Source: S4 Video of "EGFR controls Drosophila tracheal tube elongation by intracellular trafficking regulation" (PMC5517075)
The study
The authors change EGFR signalling in the tracheal (respiratory) system of Drosophila embryos and examine tube size and two proteins already known to affect it: Crumbs (Crb), an apical membrane protein, and Serpentine (Serp), a chitin deacetylase that tracheal cells secrete into the tube lumen.

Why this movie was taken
To follow both proteins together in living tracheal cells without any change to EGFR. The embryo is at stage 14, seen from the side. It carries Serp-CBD-GFP, expressed in the trachea with btlGal4, and Crb-Cherry, a knock-in at the crb gene. Green should be Serp-CBD-GFP and red Crb-Cherry (the caption does not state the colours); yellow is where both signals overlap. Single panel, one confocal plane, 63x oil objective with 2.5 zoom, imaged continuously for 6 min (401 frames, so roughly 0.9 s per frame if evenly spaced). No scale bar or clock is printed.

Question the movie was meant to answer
Where are the Serp and Crb signals in and around the tracheal cells, how do they relate to each other, and what, if anything, changes over a few minutes?

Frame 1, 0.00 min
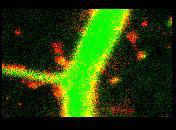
The wide tube is most likely the dorsal trunk, where a single layer of epithelial cells encloses the lumen and a narrower branch opens into it. The cells turn their apical membranes inward. Crb sits in that membrane and in other work promotes apical growth, while Serp is secreted into the lumen, where it modifies the chitin matrix that restrains tube elongation. Serp-CBD-GFP carries Serp's chitin-binding domain, so it reports secretion and luminal retention rather than enzyme activity.

At this stage the cells have already secreted plenty of Serp: the reporter fills the trunk lumen and continues into the branch. Crb-Cherry lines both sides of the lumen, marking the apical surface. The overlap there probably reflects membrane and lumen lying too close to resolve, so it need not mean binding.

Outside the lumen, discrete Crb patches lie in the surrounding tissue, and a few, including one beside the trunk, also carry Serp. These may be vesicles, since both proteins are known to be endocytosed and recycled through retromer. A still frame cannot distinguish secretion from uptake, and some Crb patches could be apical membrane of neighbouring cells or branches, because the knock-in also labels other epithelia. The movie can test whether the double-positive structures persist, move, or exchange material with the apical membrane.

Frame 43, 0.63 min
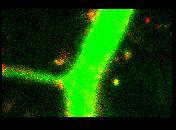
The compartments carrying Crb and Serp separate into mobile and stationary ones within seconds, favouring trafficking vesicles or endosomes over fixed membrane for at least some of them. A Crb patch just below the branch moves away from it over the first 0.2 min, drawn out with a trailing tail, then stays nearly still and fades. Such a run and pause would suit motor-driven transport, though a single plane cannot exclude movement in depth. The double-positive body beside the lower trunk barely moves; it becomes rounder and its Serp signal roughly doubles while its Crb falls only slightly. Loss of Crb signal alone cannot explain that change, so Serp loading or the body settling more fully into the plane is likelier.

Beside the upper trunk, another double-positive body first drifts away from the tube, then stretches at about 0.25 min and shifts back toward the apical side by 0.36 min, so one compartment can reverse within seconds. A Crb-rich neighbour reaches the trunk edge by about 0.2 min and blends with its Crb outline, but partly reappears outside, so delivery is not shown.

Crb-Cherry along the trunk falls to about half while the branch stays only slightly softer, so bleaching, more than focus, is likelier than rapid Crb loss. Serp still fills the lumen, as expected of a large, matrix-retained pool.

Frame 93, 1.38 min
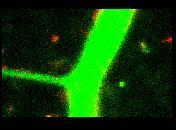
The tracheal cells bring two Crb bodies together beside the upper trunk, and the joined body then takes on more Serp signal. One waits near the apical surface while the other arrives from farther out; they touch at about 0.90 min and look like one compact body by 1.00 min. Their Crb signals add up as they join, and Serp at that place rises by 1.06 min. Fusion of endosomes would fit, but overlap in depth could look the same. From 1.16 min the body thins into two small dots, loses more than half of its Crb and moves away from the trunk to lie beside a Serp-rich body, with their signals still partly distinct. Tubulation or splitting is possible, and so is movement out of the plane.

Beside the lower trunk, the rounded body hardly moves yet loses about two thirds of its Crb, while Serp dips and mostly recovers. Crb dips and partly recovers with it, so movement in depth explains the dip. The lasting Crb loss is larger than along the apical outline, so sorting out of this body is possible, but faster bleaching of a small, trapped pool would look alike.

Above the branch, a Crb-rich body separates from the mixed body near the junction and moves away from the trunk until about 1.0 min, then pauses, while the mixed one stays and fades. Luminal Serp stays abundant, so this traffic is small against the secreted pool.

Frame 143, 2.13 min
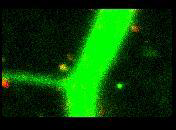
The tracheal cells move Crb and Serp compartments in both directions near the apical surface, which fits a recycling pool better than one-way delivery. The clearest case is the Serp body beside the lower trunk: from about 1.69 min it moves toward the apical side and turns diffuse, comes close to the lumen edge at 1.80 min, becomes compact again by 1.92 min and, stretched along its path, returns to its old place by 2.01 min. Such a round trip would suit a motor-driven endosome that visits the apical region, though its faint middle stretch leaves its identity less than certain and release is not visible.

The Crb-rich body that had moved away from the trunk and paused now drifts back while dimming, and ends close to the mixed body at the junction. In that junction, a large Crb-rich body appears from 1.45 min against the faint mixed one. Serp remains mainly in a cap at its edge, and when the Crb body fades within a few seconds at 1.80–1.84 min the small double-positive body is left where the cap was. This favours two touching compartments, with the Crb one leaving the plane, over fusion and sorting.

The branch blurs by 2.01 min as Crb's apical outline fades, so a focal shift contributes; but the outline is still missing when the branch sharpens somewhat at 2.13 min, so bleaching remains possible. During the blur, double-positive bodies lie over the lumen, probably in the cells covering the tube.

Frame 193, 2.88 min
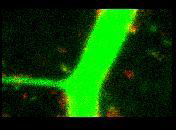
The tracheal cells bring a Serp compartment to the apical side of the upper trunk, within about 15 seconds if it is one body. It starts well outside the trunk at 2.25 min, touches a Crb-rich body at 2.39 min and lies against the trunk by 2.50 min, with the Crb body now farther out. The signals separate again, so this contact looks like passing rather than fusion. Speed and direction fit motor-driven delivery, but release into the lumen is not visible. Beside the lower trunk, the Serp body widens and dims until 2.46 min, then elongates and runs along the trunk, away from the junction, by 2.58 min. Transport therefore runs along the tube as well as toward it. A Crb-rich body that appears near its old place from about 2.62 min is probably a different compartment.

The branch blurs until about 2.50 min while double-positive bodies stand over the lumen, so the plane has moved toward the cells covering the tube. These cells evidently hold mixed compartments too. The double-positive body at the junction disappears and returns with the same focal shift.

Crb's apical outline returns within seconds at 2.72–2.80 min, once the branch is sharp, but only to about a third of its starting strength. Focus therefore explains the abrupt loss and return, while bleaching probably explains the missing part.

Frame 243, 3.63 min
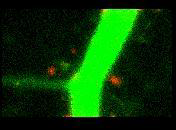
The tracheal cells keep one Crb- and Serp-bearing compartment near the junction throughout, while most other Crb disappears from this plane. The junction body shifts only slightly and both signals are strong in it at 3.38 min, so it fits a tethered endosome holding both cargoes, though shared membrane is not proven. Beside the upper trunk, a small double-positive body remains until about 3.5 min with no visible release into the lumen.

Crb fades along the trunk and branch, in the patch below the junction and in the body beside the lower trunk, mostly between 3.00 and 3.38 min. The apical outline falls to less than half although the lumen edge and the branch stay sharp, so a large focal shift cannot explain this. A fall this fast in a plane scanned without pause is most simply bleaching; small movements in depth or real Crb redistribution could add to it.

By 3.63 min the branch blurs and bright Crb-rich bodies appear near the junction and across the trunk within a few seconds. Their sudden arrival with the blur suggests compartments from another depth, less bleached than those in the old plane, not newly formed ones. Luminal Serp stays abundant.

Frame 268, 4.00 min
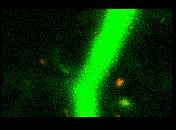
The tracheal cells hold two compartments with different Crb-to-Serp balances side by side across the trunk, and they do not mix visibly. The Crb-rich one rounds up by 3.75 min and shows more Serp, with the two signals still partly apart at 3.69 min. A Serp-rich, double-positive one emerges below it from 3.75 min, is brightest and closest around 3.88 min, then lies slightly farther away. They are probably endosomes at different sorting stages. Serp entering the Crb-rich body is possible, but so is the plane crossing a different part of it.

The trunk looks narrower with blurred edges while the branch and junction body fade, so the plane is probably moving off the tube's mid-level rather than the lumen constricting. The junction body's fading is therefore not evidence of sorting or release.

Near the branch, a Crb body shifts away from it by 3.75 min, then slows and fades. A faint Serp-bearing strand also appears near the junction; it could be a tubular compartment or out-of-plane tissue.

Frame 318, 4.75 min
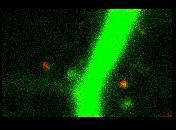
The tracheal cells keep shuttling a mixed Serp and Crb compartment while its Crb-rich neighbour stays in place. Across the trunk, the Serp-rich body swings toward the apical side by 4.12 min, stays there until about 4.20 min, then moves back to its starting place by 4.50 min. If it is one body, this short excursion fits a motor-driven endosome. Serp is uneven within it, strongest on one side, but a hollow body with cargo at its limiting membrane cannot be told from noise here. No release into the lumen is visible. From 4.35 to 4.75 min it loses about two thirds of its Crb and a third of its Serp, while the neighbour stays Crb-rich, so the two again do not merge.

Near the junction, the Serp strand bends into a hook at 4.16–4.25 min and gives way by 4.30 min to a compact double-positive body at its trunk end. It edges toward the trunk, then by 4.75 min becomes diffuse and mostly Serp. A tubule rounding up and then sorting Crb away could do this, but so could movement in depth. Crb brightens in several places together at 4.29–4.35 min, although the trunk stays narrow until about 4.5 min and only then widens. A shared step like that suggests a small change of plane into fresher Crb, so it does not count against bleaching of the earlier plane.

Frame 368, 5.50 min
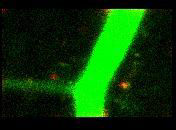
The tracheal cells keep a Crb-rich and a Serp-rich compartment side by side across the trunk without visibly merging them. The Serp-rich one moves toward the trunk and its neighbour by 4.88 min, carries a short tail pointing away from that neighbour at 4.93–5.05 min, shows a fainter one toward the trunk at about 5.14 min, becomes compact and closest at 5.25 min, then turns diffuse. This shape change fits an endosome under motor pull, perhaps forming tubules. The neighbour barely moves and keeps both signals, with Crb dominant, suggesting it is tethered or slowly maturing.

Above the branch, a Crb body drifts in small steps until it has covered about half the distance to the branch, so movement toward the apical side continues, but no delivery is visible.

The lumen narrows and dims until about 5.1 min, then recovers as the branch returns, a focal shift rather than Serp loss. The Serp bodies by the junction and across the trunk fade during that return, so depth explains their loss better than Crb sorting or secretion. Crb brightens in several places together at 5.21–5.26 min, as expected when the plane moves, yet the returned branch shows little apical Crb outline, so bleaching remains likely.

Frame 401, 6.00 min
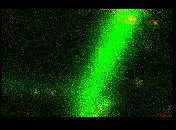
The tracheal cells bring a Crb body to the apical side of the branch. The body that had been drifting toward it lies against the branch lumen by 5.59 min and is still there at 5.65 min, then fades as the branch blurs. Delivery into the apical membrane is possible, but loss of focus at the same moment hides the outcome.

The Crb-rich body across the trunk dims from 5.50 to 5.67 min while the trunk stays sharp, then stretches and fades, leaving a faint streak near the same place at 6.00 min. Sorting or tubule formation could do this, as could its own movement in depth. A Serp-rich body beside the lower trunk becomes compact by 5.83 min and touches the lumen edge at 5.91–5.96 min, suggesting approach to the apical side, though the lumen edge also widens toward it. Release is not visible.

In the last two seconds the tube becomes narrow and diffuse, and double-positive patches overlie the lumen at two places, one where the Serp body had been. The plane has probably moved toward the tube's surface, so these are likelier endosomes or apical membrane of the covering cells than material inside the lumen. The branch is sharp at 5.91 min without a clear Crb outline, so focus alone does not explain that loss; bleaching remains likely. Across the movie, the two proteins share mobile compartments, but direction and fusion remain unproven.

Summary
The tracheal cells enclose a lumen already filled with secreted Serp-CBD-GFP and carry Crb-Cherry along their apical membrane (0.00 min). Around the trunk, they also hold discrete Crb-rich, Serp-rich and double-positive bodies, probably endosomes or other trafficking vesicles. In other work the tracheal accumulation of both proteins depends on recycling [PMC6283610], which would let cells adjust apical membrane growth and the luminal matrix together.

Over 6 min, the bodies move, pause, reverse and change their apparent Crb-to-Serp balance. Two Crb bodies join, at least in projection, at 0.90–1.00 min. A Serp body makes a round trip toward the lower trunk at 1.69–2.01 min, and another reaches the upper trunk at 2.25–2.50 min. Across the trunk, Crb-rich and Serp-rich bodies stay close from about 3.75 to 5.35 min without visibly merging, and a Crb body reaches the side of the branch by 5.59 min. Release into the lumen is never seen.

Crb's apical outline halves within 0.6 min, is lost by about 2.0 min, returns to about a third at 2.72–2.80 min, then falls again although the lumen edge stays sharp. Repeated focal shifts and probable bleaching limit what this means. The lumen stays Serp-filled, but its saturated signal would hide small changes.

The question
The movie answers this partly. Location is clearest at 0.00 min: Serp fills the lumen, Crb lines its apical boundary, and both occur in bodies around the trunk. Some bodies carry both proteins, while others are dominated by Crb or Serp (1.38, 3.63 and 4.75 min), so their distributions overlap without being identical. When the plane shifts toward the tube surface (2.05–2.6 and 6.00 min), double-positive bodies also appear over the lumen, so the cells covering it probably hold them too. Overlap at this resolution supports shared compartments but does not prove a shared membrane or binding.

Bodies move and rearrange within seconds to minutes, both toward and away from the apical side and along the tube (2.48–2.58 min). Net direction, fusion, cargo sorting and secretion remain unresolved. The Crb decline cannot be taken as biological loss: the paper's other continuously imaged movie of the same two proteins loses apical Crb signal in a similar way. This movie has no endosomal marker, so the compartments' identity is unproven, but the paper's companion movie reports that many Crb vesicles carry Rab4, a recycling-endosome marker.

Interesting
1. Neighbouring bodies keep different Crb-to-Serp balances (3.75–5.35 min). This could mean that endosomes sort the two cargoes differently, or lie at different maturation stages. I am moderately sure of the difference, less of its cause. Fast volumetric imaging with Rab4, Rab5, Rab7, Rab11 or retromer markers would test it.

2. Two Crb bodies join beside the upper trunk at 0.90–1.00 min: their signals add up, Serp rises there, and the joined body then thins into two dots that move outward by 1.24 min. Later a Serp-rich body carries a short tail at 4.93–5.05 min. Fusion followed by tubular sorting could explain such shapes. My confidence is low in a single plane; fast volumetric super-resolution imaging with a membrane marker, and retromer loss, would test it.

3. Crb's apical outline is nearly gone at 3.40 and 5.91 min, when the lumen and branch are as sharp as at the start, while bright Crb bodies still enter from other depths (3.63 min). Bleaching of the scanned plane is likelier than true redistribution. Low-dose z-stacks, a fixed-sample bleaching control and photoconvertible Crb could separate these.

